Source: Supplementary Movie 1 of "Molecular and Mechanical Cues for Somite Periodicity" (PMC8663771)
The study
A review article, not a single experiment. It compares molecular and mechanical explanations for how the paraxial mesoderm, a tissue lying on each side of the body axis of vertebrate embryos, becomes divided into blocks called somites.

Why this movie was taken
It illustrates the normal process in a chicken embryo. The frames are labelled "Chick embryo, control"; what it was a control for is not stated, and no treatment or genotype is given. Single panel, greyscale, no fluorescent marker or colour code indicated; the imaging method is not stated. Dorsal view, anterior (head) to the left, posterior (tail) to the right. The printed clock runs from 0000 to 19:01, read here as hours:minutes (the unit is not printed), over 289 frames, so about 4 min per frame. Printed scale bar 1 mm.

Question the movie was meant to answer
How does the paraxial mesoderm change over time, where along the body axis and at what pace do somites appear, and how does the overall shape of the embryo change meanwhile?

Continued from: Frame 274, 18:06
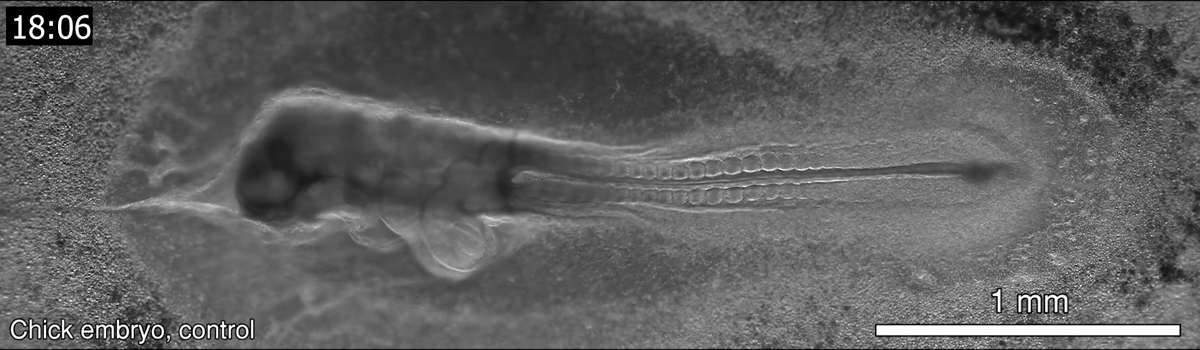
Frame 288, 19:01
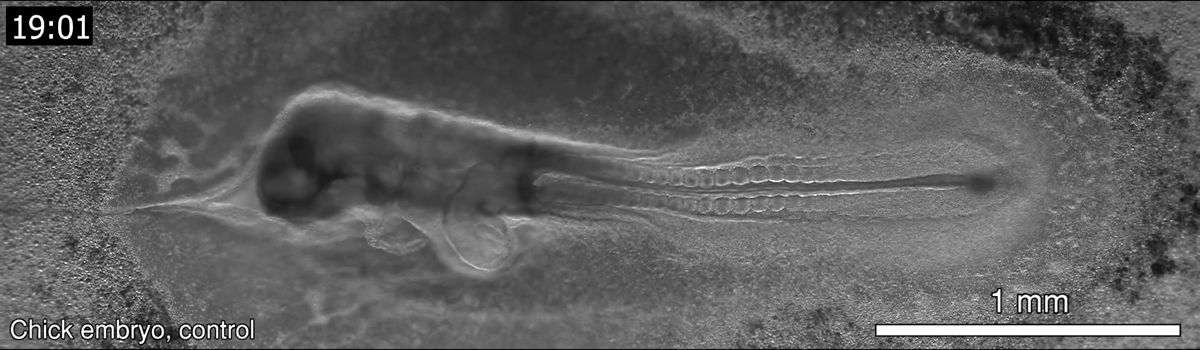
The trunk between the foregut and the tail end is still being shortened in this view, and the axis now changes alignment. Head tip and presumed portal retreat steadily by about 65–70 µm, the front somites nearly as much, the newest somites only about 20–30 µm, and the tail end by about 10 µm, so the blocks are squeezed closer together. Meanwhile the rear somite rows and tail swing about 30–40 µm toward the heart side, straightening the axis. Tissue tension or head turning could drive this swing. The membrane point thins to a faint strand that still reaches the outer margin, while the tissue beside it shifts only about 30 µm, so the membrane is stretching and need not have lost its anchor.

The heart's main lobe travels about 65–75 µm, much like the portal, so little of this descent is its own. Its sharp inner contour shrinks and refills between frames while the outer contour holds nearly still, as expected of a beating heart inside a quieter surrounding layer. The crinkled fold ahead of it broadens but remains part of the membrane beside the head.

No further somite pair is clear in 55 minutes, although fainter notches may mark the next. From eight pairs at the start the rows have reached about twenty-two or twenty-three, one pair per roughly 75–80 minutes, close to the 79 ± 8 minutes reported for unstretched chick embryos (PMC7109633). This unlabelled movie still cannot separate clock control from mechanics.

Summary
Paraxial mesoderm is cut into somites from head to tail as cells at the PSM front compact and epithelialise, while the tail end supplies new cells. In this embryo about eight pairs are present at 0000, about fourteen at 07:57, seventeen at 11:20 and twenty-two or twenty-three at 19:01. Until about 10:04 the formed somites ride headward while their rows end at nearly the same level, so new blocks must be added behind. Afterwards that travel slows and stops, and the rows reach progressively further tailward.

The axis first extends forward against an almost fixed tail end, and the open posterior neural plate narrows to a slender tract by 07:57. From 13:39 to 16:26 the tip of the midline moves tailward past still PSM, probably as the node region regresses. The forebrain broadens from 02:15 and has side lobes, probably optic vesicles, by 10:04. The presumed heart bulges from 03:42, probably beats from about 09:15 and loops. From about 12:47 the head turns or flexes, and by 19:01 head and foregut have been drawn well back tailward.

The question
The movie largely answers it. Location is clear: new somites arise where the rows meet the PSM, behind the older blocks. Pace can be counted from the notches along the neural tube: about fourteen or fifteen pairs in 19 hours, one per roughly 75–80 minutes. This is close to the 79 ± 8 minutes reported for unstretched chick embryos in a matching set-up (PMC7109633) and somewhat faster than the usual 90 (PMC11025740). The onset of any single cleft stays uncertain. Overall shape change is clear: elongation and neural plate narrowing by 11:20, then head bending, heart looping and trunk shortening by 19:01. Whether clock or mechanics sets periodicity is not answered, because neither oscillations nor forces are visible.

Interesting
The heart bulges and the head turns toward the embryo's left if this is a dorsal view, but toward the usual right if it is ventral. A control of the same stage, length and authorship is described as a ventral view (PMC7109633), so a ventral view is likelier than reversed situs (fairly sure). Staining for Pitx2, normally left-sided, would decide.

The distance from the last distinct somites to the tail end stays near 0.75 mm until 11:20, then falls to about 0.55 mm by 19:01. Segmentation may be outpacing posterior supply, although trunk compression contributes (low to moderate confidence). Labelled PSM cells with a somite-boundary marker would separate these.

The head tip retreats over 0.3 mm after 11:20 while the tail end hardly yields, and the somites between are squeezed: spacing of early mid-row blocks falls from about 83 µm at 0000 to about 50 µm by 18:06. Tissue traction, compression or out-of-plane bowing is possible (shortening in this view certain, cause unsure). Cutting the membrane or flanking tissue and measuring recoil, with three-dimensional imaging, would test this.

